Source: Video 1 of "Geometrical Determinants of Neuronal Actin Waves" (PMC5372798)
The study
The authors culture hippocampal neurons from embryonic day 18 mice on glass carrying poly-L-lysine adhesive stripes of set widths (2 or 6 µm, or combinations), which impose the shape of the cell. They study actin waves, growth-cone-like membrane structures already known to move along neurites, together with neurite growth.

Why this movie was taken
It is the example time-lapse of a live, young neuron with two neurites extending in opposite directions from the cell body (soma) along one straight stripe. Such cells were filmed at about 1 to 2 days in culture. Phase contrast, x20 objective, single panel, no fluorescent marker and no drug treatment; actin itself is not labelled. The adhesive stripe can be seen as a horizontal band of slightly different grey. The printed clock runs from 4 to 400 min over 100 frames, about 4 min apart. The stripe width and the length of the scale bar are not stated for this file.

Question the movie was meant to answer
Do any structures travel along the neurites, where and how often, and what do the neurite tips and the soma do over time?

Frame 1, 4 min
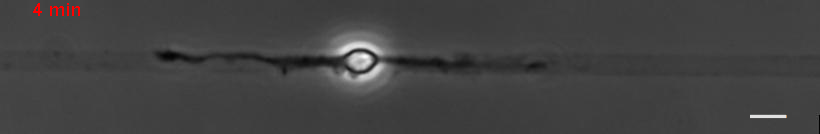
This embryonic hippocampal neuron is at an early stage of building its shape: a rounded soma has put out two neurites that the adhesive stripe forces into opposite directions, and neither is yet clearly the axon. Each neurite normally extends through microtubules filling its shaft and a growth cone at its tip, where actin polymerization pushes the membrane forward, adhesion to poly-L-lysine gives grip, and myosin pulls back. Actin waves are known from other work to be growth-cone-like swellings that arise near the soma and travel outward, carrying actin and associated proteins toward the tip. The movie asks how often such structures appear here, and whether their arrival goes with tip advance or soma movement.

The soma is phase-bright and spindle-shaped, so it is thick, apparently healthy and drawn out along the stripe axis. The slightly longer neurite, A, has a thin shaft ending in a compact, dense tip, and is thicker near the soma, with small side protrusions. Neurite B has a broadened, ragged patch midway, then a faint, thin stretch to a small tip. The patch on B and the thick base of A could be actin waves, but they could equally be static varicosities or spread membrane; only outward movement would tell, since actin itself is unlabelled.

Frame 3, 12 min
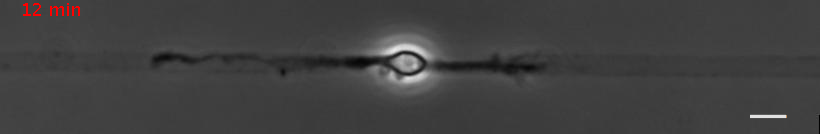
The soma is moving along its own neurite toward B, covering more than one soma length in 8 min, mostly in the second 4 min. Both tips stay almost in place, as does a small spot left beside A's shaft, so this is real translocation rather than stage drift. A's shaft is thereby lengthened and B's shortened without either tip growing.

Ahead of the soma, B's ragged patch travels outward over a similar distance and merges with the tip region, which is now broad and spiky. That supports an actin wave, although B's tip has not clearly advanced. The thick base of A instead follows the soma, so it is not an outward wave but probably trailing cytoplasm.

The soma's rear is now drawn into a cone toward A, suggesting that A is still anchored and under tension. Traction from the wave probably helps pull the soma, but microtubule motors drawing the nucleus forward or myosin contraction behind it could also contribute; one coincidence cannot separate these.

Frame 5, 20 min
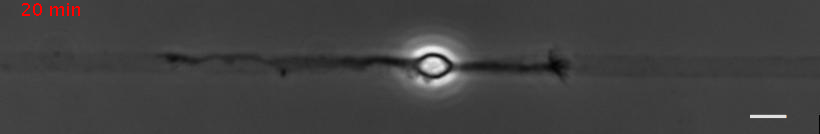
The wave on B has now delivered its material to the tip, and the tip responds by growing. The ragged swelling gathers at the end of B and becomes a compact, fan-shaped growth cone with spiky, filopodia-like protrusions, leaving a smoother shaft behind it. The tip then moves onto fresh adhesive, advancing about as far in each 4 min step. This strengthens the actin-wave reading: actin and adhesion proteins brought by the wave probably boost protrusion and grip at the tip.

The soma keeps following but slows, covering about twice as much ground in the first 4 min as in the second. Tip and soma advance by similar amounts, so B keeps nearly the same length while A's shaft is stretched further. A's tip draws back slightly, then holds, suggesting that its anchorage partly yielded.

By 20 min the soma is shorter and rounder, its rear cone reduced, as if pulling along its axis had eased or its rear had contracted. Phase contrast cannot tell which.

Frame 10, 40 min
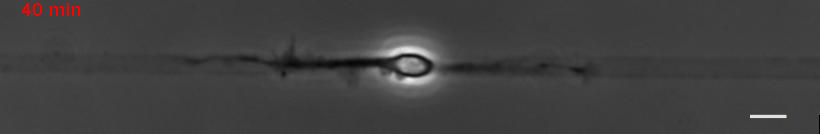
The neuron has reversed its pull: a second actin wave, now on A, travels outward and the soma follows it. B's growth cone first narrows from a fan to a slender tip, still advancing until about 28 min, then stalls, while the soma creeps to a halt. At 32 min, with the soma rounded and stationary, a spiky swelling emerges within A's broad proximal shaft, some distance from the soma. It moves steadily toward A's tip but has not reached it, and the tip does not grow.

Only after the swelling appears does the soma move back toward A, becoming elongated again. The shaft linking it to the wave turns straight and dense, as if loaded, while B's tip holds and its shaft lengthens and thins. This order strengthens the idea that waves grip the stripe and pull the soma. Elastic recoil of the stretched A, released as B's traction faded, could contribute. A's thick base, earlier read as merely trailing cytoplasm, may have held material that formed this wave.

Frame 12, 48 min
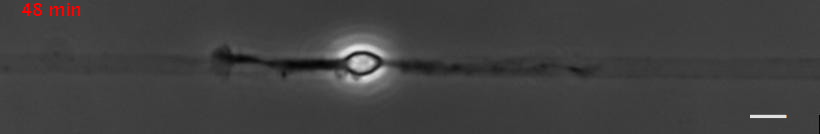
The second wave reaches A's tip and rebuilds it into a growth cone. The wave's spiky front moves outward, faster in the second 4 min, and by 48 min the thin, tapered tip has become a broad, dense fan. The tip had drawn back toward the approaching wave by 44 min, so the two met partway, and the new fan has not regained the lost ground. Arrival on A therefore goes with enlargement but not yet net growth; other work has described similar retraction before a wave arrives, probably from weak distal adhesion or contraction along the shaft.

The soma keeps translocating toward A at a nearly even pace, more than one soma length in total, past a spot that stays fixed on the stripe. A thus shortens from both ends, which suggests contraction or recoil within A adds to the wave's traction. B's tip stays anchored, so its shaft lengthens passively and the soma's rear tapers into it, as expected under tension.

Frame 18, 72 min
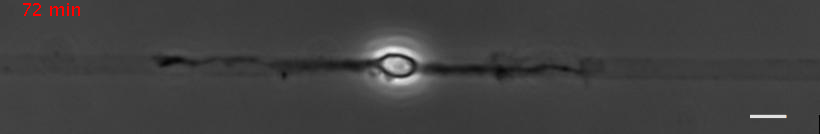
The neuron completes another growth-and-pull cycle, then switches sides again. A's tip, supplied by the second wave, now grows: it jumps forward most in the first 4 min, slows, and stalls from about 60 min as its spiky fan narrows to a slender, dense tip. Arrival on A is thus followed by net extension, as on B, and the short burst fits a limited supply of actin and adhesion material.

The soma creeps toward A until 56 min, then drifts slowly back. At 64 min a spiky swelling, a third actin wave, is visible partway along B and moves outward. The soma then speeds up behind it, covering most of its return in the last 8 min, while B's tip holds and the wave has not reached it. This again suggests wave traction. The slow drift preceding the visible wave, however, points to fading pull from A, residual tension in B, or a wave still too thin to see.

A's distal shaft stays wavy, so it is probably under little tension; the stretch falls between the soma and the fixed spot, perhaps an anchorage.

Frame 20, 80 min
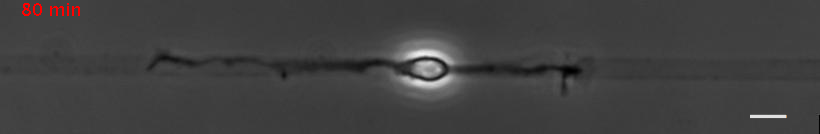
The third actin wave reaches the end of B, so this neuron has now sent waves to B, A and B in turn, with roughly an hour between the two arrivals on B. The spiky swelling travels outward at a fairly steady pace, about twice as far as the soma overall, and by 80 min it has merged with the thin tip into a compact, dense growth cone. B's tip has roughly held its position, so enlargement again comes before any net growth. A side protrusion travels with the wave and lengthens beyond the stripe edge, probably a filopodium-like extension with little grip there.

The soma follows toward B but covers about half as much ground in the second 4 min, although the wave keeps moving. Soma pull is therefore not simply set by wave speed. Its rear is drawn into a cone toward A by 80 min, suggesting rising resistance from A, though weakening traction is also possible. A's slender tip stays anchored, edging outward only slightly.

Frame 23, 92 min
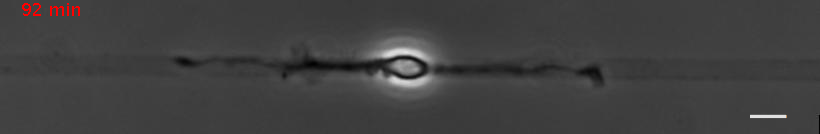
The neuron switches sides again: a fourth actin wave starts on A while the third wave's delivery to B is converted into growth. B's tip advances almost entirely by 84 min, then nearly stalls as its growth cone turns compact and hooks toward the stripe edge. This is a brief burst like the earlier ones. The off-stripe side protrusion is gone by 84 min, fitting poor grip there.

On A, faint spiky protrusions appear at 84 min in the proximal shaft, about one soma length from the soma, while the soma is still stationary. They become a ragged swelling that speeds outward and nears the fixed spot by 92 min. The soma follows slowly, then about twice as fast, tapering toward A; wave before soma again favours wave traction.

A's tip retracts steadily throughout, even before the soma moves toward it and while the spot holds. The soma's present movement shortens A and so is not dragging the tip back. Tension stored while A was being stretched, contraction within A or weakened distal adhesion could each do it; in other hippocampal cultures, blocking myosin II abolishes this kind of retraction (PMC5741660), which favours contraction.

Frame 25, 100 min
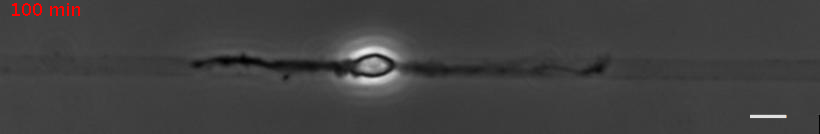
The fourth wave has all but reached A's tip, and the soma is still being drawn after it. The spiky swelling moves well past the fixed spot by 96 min, then condenses into a smoother, dense stretch merging with the thin distal shaft by 100 min. This comes about 50 min after the previous arrival on A, close to the spacing on B.

A's tip again retracts to meet the wave, slightly more in the second 4 min, and has not yet fanned out. The soma moves about one soma length, a little faster in the second step, so A shortens from both ends. Wave traction plus contraction within A would fit. The spot stays put as the shaft and wave slide past, so it is probably debris or left-behind membrane, not the anchorage suggested earlier.

B's tip edges outward until 96 min, then holds while its hook swings to the other stripe edge, probably continued probing. Its anchored shaft lengthens, and the soma's rear becomes pointed toward B, suggesting tension from both sides.

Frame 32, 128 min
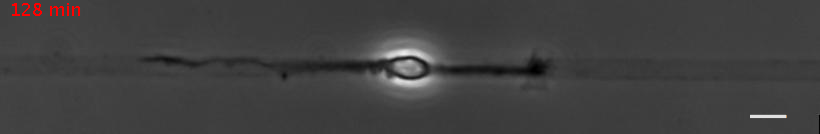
The neuron completes the A cycle and then reverses again, with a fifth actin wave on B. After the fourth wave arrives, A's tip fans out and advances nearly a soma length, mostly between 104 and 108 min, then only creeps outward as it narrows: the same short burst of growth as before.

By 116 min, with the soma almost stationary, spiky protrusions appear in B's proximal shaft. They form a wave that travels quickly at first, slows, and merges with the tip as a dense, spiky growth cone by 128 min, about 48 min after the previous arrival on B. B's tip was already retracting by 116 min, before the soma had moved much, and loses more than a soma length, mainly between 120 and 124 min. Arrival therefore restores a growth cone but not the lost length.

The soma accelerates toward B as the wave slows, while B's shaft becomes straight and dense. Firmer wave grip on the stripe probably transmits more pull, though shaft contraction could do the same. A's tip still creeps outward and its distal shaft stays wavy, so little of this tension seems to reach it.

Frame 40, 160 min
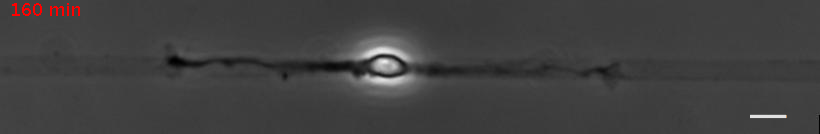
The neuron finishes the B cycle and starts another on A. Supplied by the fifth wave, B's tip advances well over a soma length, mostly by 140 min, then nearly stalls as its fan narrows. That recovers much of the length lost before arrival. The soma's creep toward B fades over the same period.

At 144 min a spiky swelling, the sixth wave, is obvious in A's proximal shaft, and the soma has just begun to reverse; a faint side protrusion on that shaft at 140 min may be its start. The wave slides past the fixed spot, speeds up, and merges with the tip by 156 min, just over 50 min after the previous arrival on A. This steady rhythm on each neurite suggests a refill time for actin or its regulators, probably with the sides competing.

A's tip holds until 148 min although the soma is already moving, then retracts about a soma length as the wave nears. Local contraction or weakened adhesion again explains this better than soma pull. By 160 min the rebuilt growth cone has regained nearly half the loss.

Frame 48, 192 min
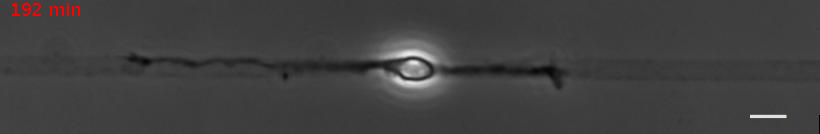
The neuron repeats the whole cycle: A uses the sixth wave's delivery to grow, then the neuron launches a seventh wave on B. A's growth cone advances nearly a soma length, mostly within the first 4 min, and stalls by about 172 min, while the soma drifts only slightly toward A.

At 180 min a compact, spiky swelling appears about one soma length ahead of the nearly stationary soma. It travels outward rapidly and joins B's tip by 192 min. The soma moves mainly after the wave appears, and its rear is drawn into a cone toward A, again favouring wave traction over independent soma movement.

B's tip retracts by about a soma length from 180 min to meet the wave, so B shortens from both ends; its now straight, dense shaft suggests contraction or loading. A's tip roughly holds and its distal shaft stays wavy.

The alternation is strict so far, but B waited about 64 min since its last arrival, against 48 min before, so the rhythm is looser than I suggested. This fits alternating competition for shared material better than a fixed timer, though neither is proven.

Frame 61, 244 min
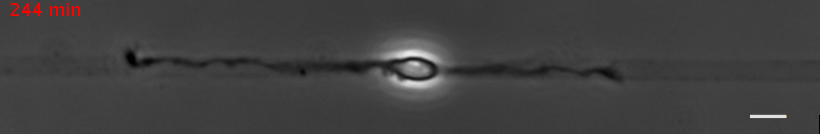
The neuron spends the seventh wave's delivery on B, quietens for about 20 min, then sends an eighth wave along A. B's tip advances well over a soma length, mostly by 200 min, and stalls from about 208 min as a slender growth cone on a now wavy distal shaft, so the tension there has probably eased. The soma's creep toward B ends by about 220 min.

At 224 min A's proximal shaft thickens and grows side spikes, and in the same step the soma reverses toward A, covering about half its length by 236 min. The swelling passes the spot at 228 min, lies midway along the distal shaft at 232 min and merges with the tip region by 236 min, roughly one soma length or more per 4 min. It therefore travels like earlier waves, though it is slimmer. A's tip does not draw back to meet it this time; its dense end pulled in briefly at 220 min and re-extended before delivery, with almost no net growth by 244 min. Alternation holds, but A waited about 80 min, so the rhythm is not a fixed timer.

By 244 min the soma drifts slightly back toward B without an obvious wave there, perhaps passive recoil. The spot, still until the wave passed it, then shifts slightly outward and afterwards about half a soma length toward the soma. The wave membrane probably picked it up, so it now moves with the shaft.

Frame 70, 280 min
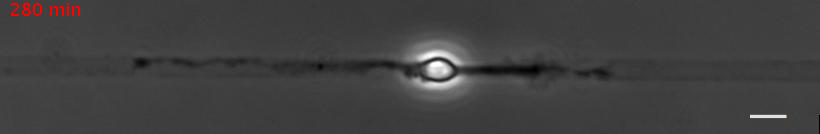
The neuron is slowly building a new pull on B, which becomes recognisable as a ninth actin wave. B's proximal shaft looks thickened from about 252 min. A small spiky thickening stands about one soma length ahead of the soma at 272 min, and by 276 to 280 min the shaft behind it is straight and dense, ending in a ragged swelling with side spikes. The swelling is then more than two soma lengths ahead of the soma, has paused between 276 and 280 min, and has not reached the tip.

The soma barely moves until 256 min, then creeps about half its length toward B, becoming rounder and pointed on that side. This creep precedes the obvious swelling, so the wave-before-soma order is less clear here: early thickening may already grip, or shaft contraction may pull first. The spot on A follows the soma, fitting a dragged shaft.

Both tips stay active without net growth: A briefly forks, then condenses, and B forks, then draws back slightly by 280 min. Alternation holds, but B has waited at least 88 min since its last arrival, so the cycle is probably slowing.

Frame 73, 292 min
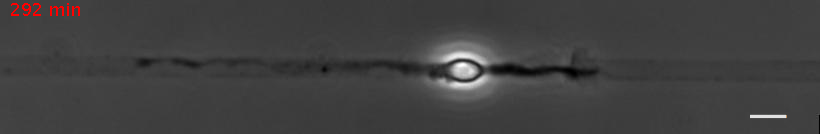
The ninth wave reaches B's tip by 284 min, about 92 min after B's previous arrival, confirming that the cycle has slowed. B's faint distal stretch draws back by more than half a soma length as the wave advances, and the two merge into one dense, spiky growth cone. Its tip pushes out by 288 min, then slips back partway by 292 min while a side protrusion spreads past the stripe edge, so arrival has not yet given net growth.

The soma creeps about two-thirds of its length toward B, slightly faster in the last step, and its rear is drawn into a ragged cone toward A, whose tip holds. B shortens from both ends and its shaft becomes gently bent rather than taut. A simple tight-cable pull therefore fits less well here; contraction behind the nucleus or motor-driven nuclear movement may contribute.

At 288 min, spiky protrusions also appear midway along B. By 292 min they have gone from there and a thick, spiky swelling lies more than a soma length farther out, just behind the tip. A small following wave moving at the usual speed would do this, but so would leftover membrane fading as the main swelling slips back; 4 min steps cannot separate them.

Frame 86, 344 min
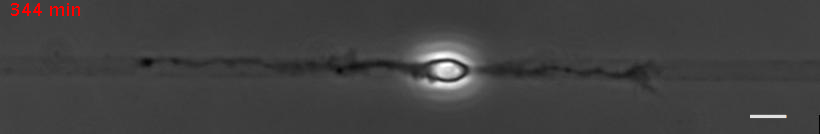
The neuron turns the ninth wave's delivery into growth on B, then swings its pull back to A, where a tenth actin wave is recognisable by 344 min. The spiky swelling just behind B's tip moves into the tip by 296 min, and the tip advances about one and a half soma lengths, more than half of it by 300 min, then only creeps, although its growth cone stays forked and spiky. That timing is compatible with a small following wave on B, without proving one. B's shaft becomes thin and wavy, so its tension has probably eased.

The soma creeps toward B until 300 min, pauses until about 320, then moves about two-thirds of its length toward A. A's proximal shaft turns dense by 336 min, and a spiky swelling reaches the spot at 344; A's tip roughly holds. Soma reversal again precedes an obvious wave, so early unseen grip, contraction within A or fading traction from B could start it. Alternation between sides persists, but A has waited over 100 min.

The spot kept shifting toward B while the soma paused, so simple dragging by the soma, as suggested earlier, does not fully explain it.

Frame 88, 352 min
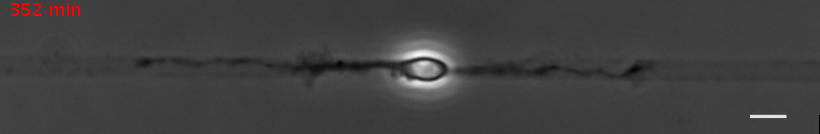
The neuron now commits its pull to A: the tenth actin wave strengthens and passes the spot, with the soma following. At 348 min spiky protrusions spread along a long stretch on either side of the spot, and by 352 min they have gathered into a compact, growth-cone-like swelling beyond it. This outward movement confirms a wave, although it is still far from A's tip.

The soma moves about half its length, faster in the second 4 min, and the shaft linking it to the wave is straight and dense. Acceleration as the swelling consolidates fits growing grip and traction, although contraction of that shaft would look similar. The spot barely moves while both wave and soma advance, so it is not simply carried by either.

B lengthens mainly by soma movement: its distal shaft stays wavy, so little tension seems to reach the tip. B's forked growth cone collapses into a compact, slender tip and draws back slightly, probably as local protrusion runs down. A's thin tip holds its place as a small dense knob, with no growth before delivery.

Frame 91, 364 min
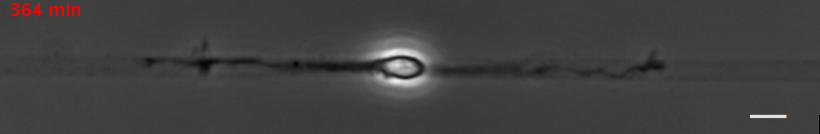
The neuron keeps its pull on A: the tenth actin wave runs outward at a nearly steady pace, about two and a half soma lengths in 12 min, but has not reached the tip. It condenses from a ragged streak at 356 min into a compact, spiky swelling whose side protrusions extend past the stripe edge.

The soma follows by only about half its length, moving fastest in the last 4 min although the wave does not speed up, so delayed traction or shaft contraction may set its pace. The shaft just behind the wave becomes thin, while the part near the tapered soma stays dense.

The spot now travels outward about one soma length, faster than the soma but slower than the wave. Shaft stretched by wave traction, or membrane transport, could carry it.

A's tip holds, then draws back slightly by 364 min as the wave nears. B's tip advances about a quarter soma length and becomes spiky again without a visible wave, so its collapse at 352 min was transient and local actin can still support modest growth.

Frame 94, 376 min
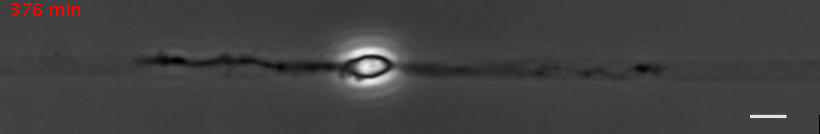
The tenth actin wave stops just short of A's tip and joins it only by 376 min, well over two hours after the eighth wave arrived there, so delivery to A has become much rarer than at the start. At 368 min the spiky swelling is still separated from the tip by a thin neck of about half a soma length. At 372 min its thickest part and side spikes lie farther back, and by 376 min a continuous dense stretch leads into the tip. The tip edges outward by only about an eighth of a soma length, then holds, so there is no growth burst yet.

The soma moves about three-quarters of its length toward A, roughly half of it in the last 4 min, while the wave makes little further headway. A gripping swelling could sustain the pull even when stalled, but A's distal shaft is bent rather than taut. The spot jumps outward by 368 min and then nearly holds as the soma closes on it, which favours contraction or nuclear transport near the soma.

B's tip briefly forks, then condenses and draws back slightly by 376 min. The soma's rear becomes pointed toward B, suggesting resistance, although B's distal shaft stays wavy.

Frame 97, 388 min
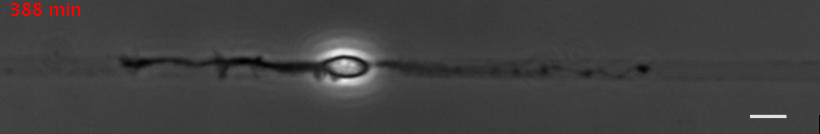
The tenth wave's delivery on A now becomes growth, and a second spiky swelling forms on the same neurite before any new wave appears on B. A's growth cone first fans out by 380 min, with filopodia-like spikes reaching past the stripe edge. Its tip then advances about half a soma length by 384 min and holds while condensing. The burst thus comes within about 8 min of merging, much as after earlier arrivals.

Midway along A, where a faint bulge was already visible at 376 min, the shaft thickens and by 384 min carries side spikes, more distinct by 388 min. Its leading edge shifts outward only slightly in that last step, so it could be an eleventh wave or membrane left behind by the tenth. If it travels, strict alternation fails.

The soma moves more than half its length toward A, slowing throughout. It rounds, then elongates by 388 min as its front advances and its rear holds, suggesting renewed pull from the gripping swelling or local contraction. B's tip body stays anchored while its terminal spikes withdraw, consistent with weak local protrusion.

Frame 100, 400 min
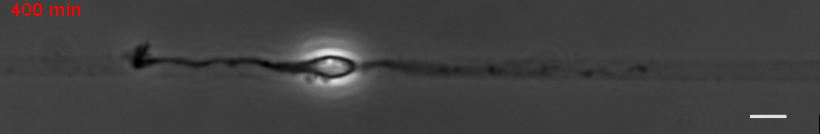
The swelling on A travels, so it is an eleventh actin wave rather than leftover membrane, and strict alternation fails: A receives two waves in succession. Its spiky front moves outward, fastest between 392 and 396 min, leaving a thin, wavy shaft, and by 400 min it has merged into a dense fan reaching past the stripe edge. This arrival comes only about 24 min after the tenth wave joined A's tip, so A's supply was probably not exhausted, or B failed to compete.

A's tip opens into a thin fan, then forks, but its dense body draws back about a third of a soma length to meet the wave. Net growth had not followed when filming ended. The soma creeps a similar distance toward A at an even pace although the wave changes speed, so traction alone does not set its rate; shaft contraction or nuclear transport may contribute. B's tip stays anchored but loses its dense body, probably as local actin runs down.

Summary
This young neuron shuttles material and pulling force between two opposed neurites. Growth-cone-like swellings, probably actin waves, form in the proximal shaft or partway along a neurite, travel outward and rebuild the tip into a broad growth cone. The tip often draws back to meet the wave, then usually grows in a short burst and stalls. Most bursts do little more than regain the lost ground. The soma follows the active side, probably pulled by wave traction, with shaft contraction or nuclear transport possibly helping.

Arrivals alternated: B at about 16–20 min, A at 48, B at 80, A at 100–104, B at 128, A at 156 and B at 192. The cycle then slowed, with a slimmer wave on A at 236 min, B at 284 and A at about 376. Alternation broke when A received another wave by 400 min. The soma swung repeatedly, far toward B in the slow phase, and finished nearly one soma length to A's side of its starting point. B's tip gained roughly three soma lengths overall, A's less than one.

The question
Structures do travel along both neurites: I count eleven, five on B and six on A, with a possible small twelfth on B at 288–296 min. That is roughly 0.8 per neurite per hour, with arrivals about every half hour until 192 min and less regularly later. Clear runs are 32–48 min on A, 116–128 on B, 144–156 on A, 224–236 on A and 344–364 on A. Tips enlarge on arrival and mostly then extend (128–140, 292–300 min). The soma reverses with the active side, often as or after a wave appears (32–40, 180–192, 220–228 min), but sometimes before one is obvious (256–272, 320–344 min). The movie clearly answers where, how often and what happens, but not causation or actin content.

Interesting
First, the neurites took turns, then lost the rhythm. In other cultured hippocampal neurons, waves enter different neurites without an obvious order (PMC4805541), so near-strict alternation may come from having only two neurites competing for a shared supply of actin or its regulators. Confidence is moderate for the pattern and low for the cause, from one cell. Test: image labelled actin in many two-neurite cells, and trigger a wave on one side by local Rac1 photoactivation to see whether the other is suppressed.

Second, tips often retract before waves arrive, even before much soma movement (84, 116 min), though not before the slim wave at 236. In rat hippocampal neurons, inhibiting myosin II abolishes such retraction (PMC5741660), so contraction is the likelier cause here, with stored stretch or weakened adhesion still possible. The timing is fairly secure, the mechanism in this cell is not. Test: inhibit myosin II in one neurite only and image adhesions with a traction sensor.

Third, B gained far more length than A from a similar number of waves, and most of B's lasting gain came around its first wave and after its ninth. Wave count alone therefore does not set growth, which fits a report of no positive correlation between wave number and elongation (PMC5741660), although another links most early outgrowth to wave arrival (PMC4805541). B may sometimes hold its gains better, perhaps through microtubule stabilisation or early axon bias. The asymmetry is clear, its meaning speculative. Test: image microtubules, then score axon identity later.

